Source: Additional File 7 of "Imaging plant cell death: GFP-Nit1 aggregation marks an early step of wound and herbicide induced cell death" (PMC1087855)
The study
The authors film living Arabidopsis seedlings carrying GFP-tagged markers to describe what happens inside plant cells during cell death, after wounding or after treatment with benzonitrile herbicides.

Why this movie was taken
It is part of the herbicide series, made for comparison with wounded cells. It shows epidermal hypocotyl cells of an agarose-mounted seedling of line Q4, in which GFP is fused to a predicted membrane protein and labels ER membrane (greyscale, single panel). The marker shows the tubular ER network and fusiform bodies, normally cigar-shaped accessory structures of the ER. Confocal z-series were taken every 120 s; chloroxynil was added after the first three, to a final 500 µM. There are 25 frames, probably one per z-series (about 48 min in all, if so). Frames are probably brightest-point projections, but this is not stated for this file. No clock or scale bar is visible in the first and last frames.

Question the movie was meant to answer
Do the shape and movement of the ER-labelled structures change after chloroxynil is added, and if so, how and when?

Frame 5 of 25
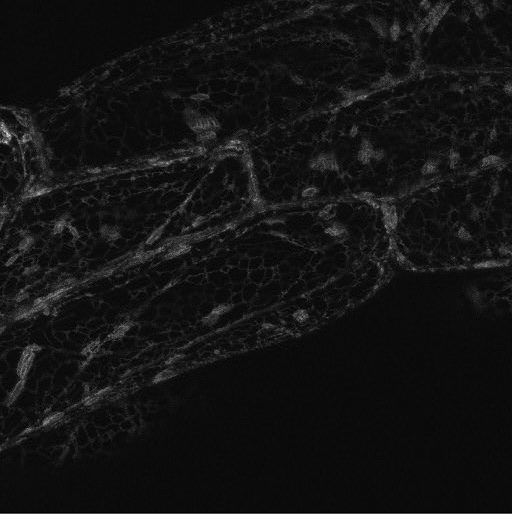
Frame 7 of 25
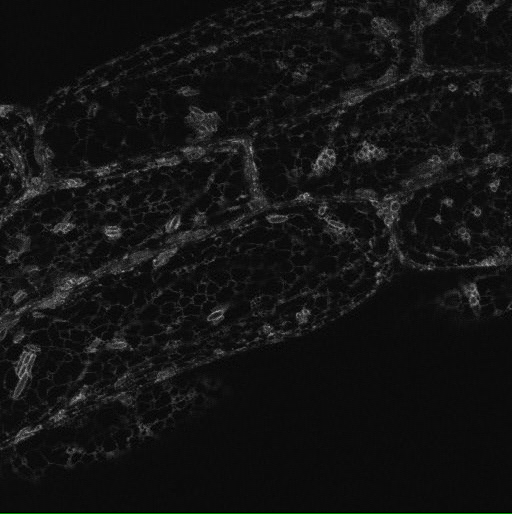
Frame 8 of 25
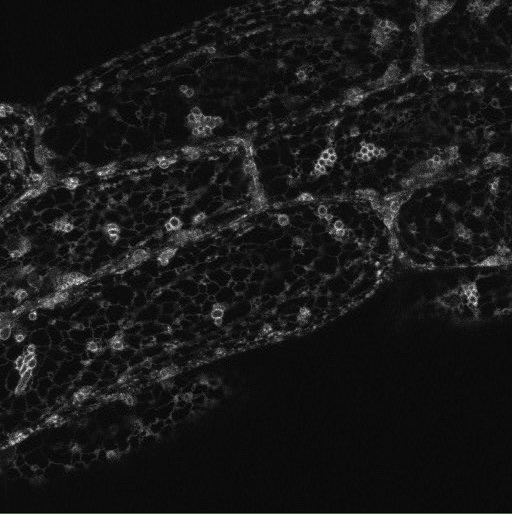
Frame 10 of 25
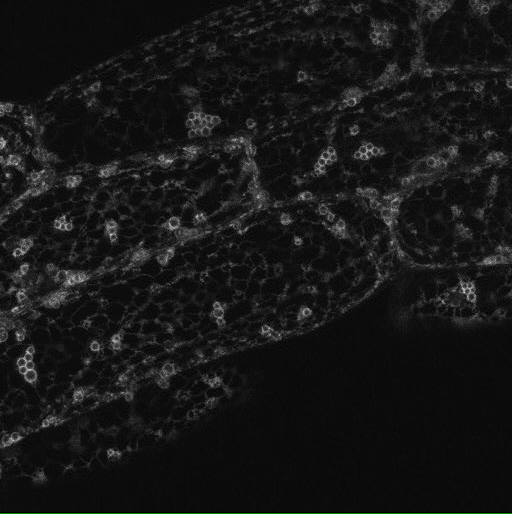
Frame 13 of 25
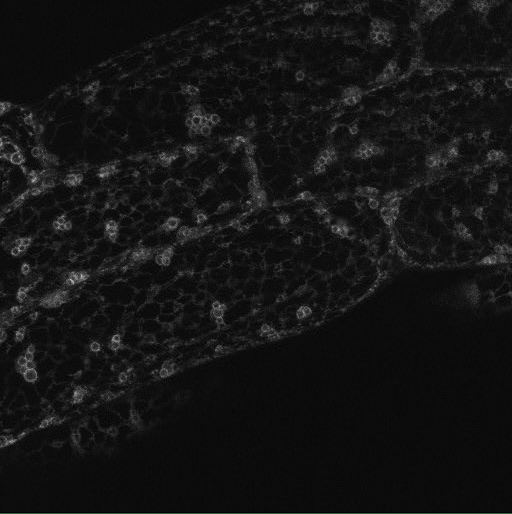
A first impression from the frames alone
One spindle may become two or three rings: possible pearling or budding during rounding. Seen: in frames 6-7 this site holds what looks like one outlined spindle. In frame 8 it holds a ring with a smaller ring attached, and in frames 10-12 a short chain of two or three unequal rings. The long parallel rods at the left end of the cell likewise end as a chain of rings lying along the former rod axis. A stack in the middle cell behaves differently: its side-by-side rods become a column of rings, which fits one rod giving one ring. Inference: some rods may divide or pinch as shape support fails, as membrane cylinders under tension can. That would differ from simple relaxation to a sphere and would undermine the notes' constant-membrane-area argument, which assumes one rod gives one sphere. A second body hidden beneath the first is the main alternative.

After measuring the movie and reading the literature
Ring chains probably come from clustered rods
After the herbicide, a chain of little rings that seemed to come from one spindle-shaped body is more likely to come from several neighbouring bodies each rounding up, although at the chain site itself splitting could not be strictly excluded.

Two limits come first. The test that would settle this, counting bodies in raw z-slices, cannot be run on projections taken every 2 min. And a surface-area budget, which at first seemed to rule out splitting, fails its control. The three rings together need 1.4-1.7 times the spindle's area, but a rod that appears to give a single ring shows the same excess, and a 1 px error is as large as the effect. It is not used.

Fusiform bodies (ER bodies) are cigar-shaped swellings of the ER that round up after chloroxynil, as the authors report. The question is whether one rod can become several spheres.

The chain at the isolated site is real: a large ring with small ones attached in frame 8, three rings by frame 10. The "lone spindle" before it is not. Two offset bodies are visible in frame 5, bright material lies beside the spindle in frame 6, and a second wall and haze are present in frame 7. Grey levels beside it in frame 7 reach 34 and 48 on its two sides, against 15-22 beside a lone rod. The small rings appear on those sides. The neighbours are hazy, however, so only one of three final rings has a fully outlined forerunner.

Where rods are clearly outlined, 6 of 6 gave one ring each, at four sites in this one movie. They include the longest rod in the left bundle, which the first reader thought ended as a chain. It is the body marked by the red arrow in Figure 8C, and it becomes one large sphere. The bundle as a whole goes from about six bodies to six rings. Width profiles in frames 6-8 show no neck, although the same measurement finds the junctions in the finished chain.

Some evidence goes the other way. At three sites there are more rings than clearly outlined bodies, and at x 329, y 217 a small ring appears in frame 8 with only haze before it. Division or new vesicles there remain possible, at about 10% and 9%.

The best reading, at about 80%, is that the chains come from clusters with each rod rounding once. That the haze is buried rods is inferred, and the cause of rounding is untested. The only other ER-membrane movie has no rods to follow. Literature searches found no report of ER-body pearling. The event itself is the rounding already in the source paper; the one addition is a small count.

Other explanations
1. One rod pearls or divides: about 10%. For: touching unequal rings; 3 sites with more rings than outlined bodies; excess area would not exclude it, as the control fails too. Against: 0 of 6 clear rods did so; no neck seen; in frames 8-10 the chain stands near upright while the spindle lay about 30 degrees from horizontal (rings could have rotated).
2. Small rings are new ER vesicles or buds formed beside the rounded body: about 9%. For: small rings sharpen from frame 8 to 10, and one appears at x 329, y 217 without a clear forerunner. Against: at the isolated site material is already there in frame 7; the main ring stays 9.3-9.4 px equal-area diameter in frames 8-10.
3. Imaging artefact: about 1%. The rings persist for many frames with little drift.

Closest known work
Nearest, opened: PMC1087855 (source). Same movie; rod-to-sphere rounding is reported and shown for one marked rod. It gives no counts and does not discuss ring chains. What is left as new is only a small one-to-one count (6 rods), which extends that result and is not a new phenomenon.
PMC3947992 (ER-body review, opened by keyword): normal rod shape and ER continuity; no drug-induced rounding or fission in the passages read. PMC3498303 (opened by keyword): ER aggregates in the ermo3 mutant, different. PMC2435237 (opened, no match). PMC6876568 (opening only, not opened): reticulon-driven fission of ER tubules in animal cells, different structure. No ER-body pearling paper found.

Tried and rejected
Area and volume budget: rejected as a discriminator because the one-to-one pair shows the same 1.4-1.7 area excess, and 1 px errors are as large as the effect. Automatic wall-peak count across the spindle: missed the shoulders and also the second wall of the lone rod in frame 6, so grey levels at fixed distances were used instead. Total brightness per site: not used, since mean frame intensity changes (19.4 to 24.1 around frame 8). Ellipse fit of the long rod: only 82-88% of points fit. My first count of three outlined rods in the stack was corrected to two plus a dim band.

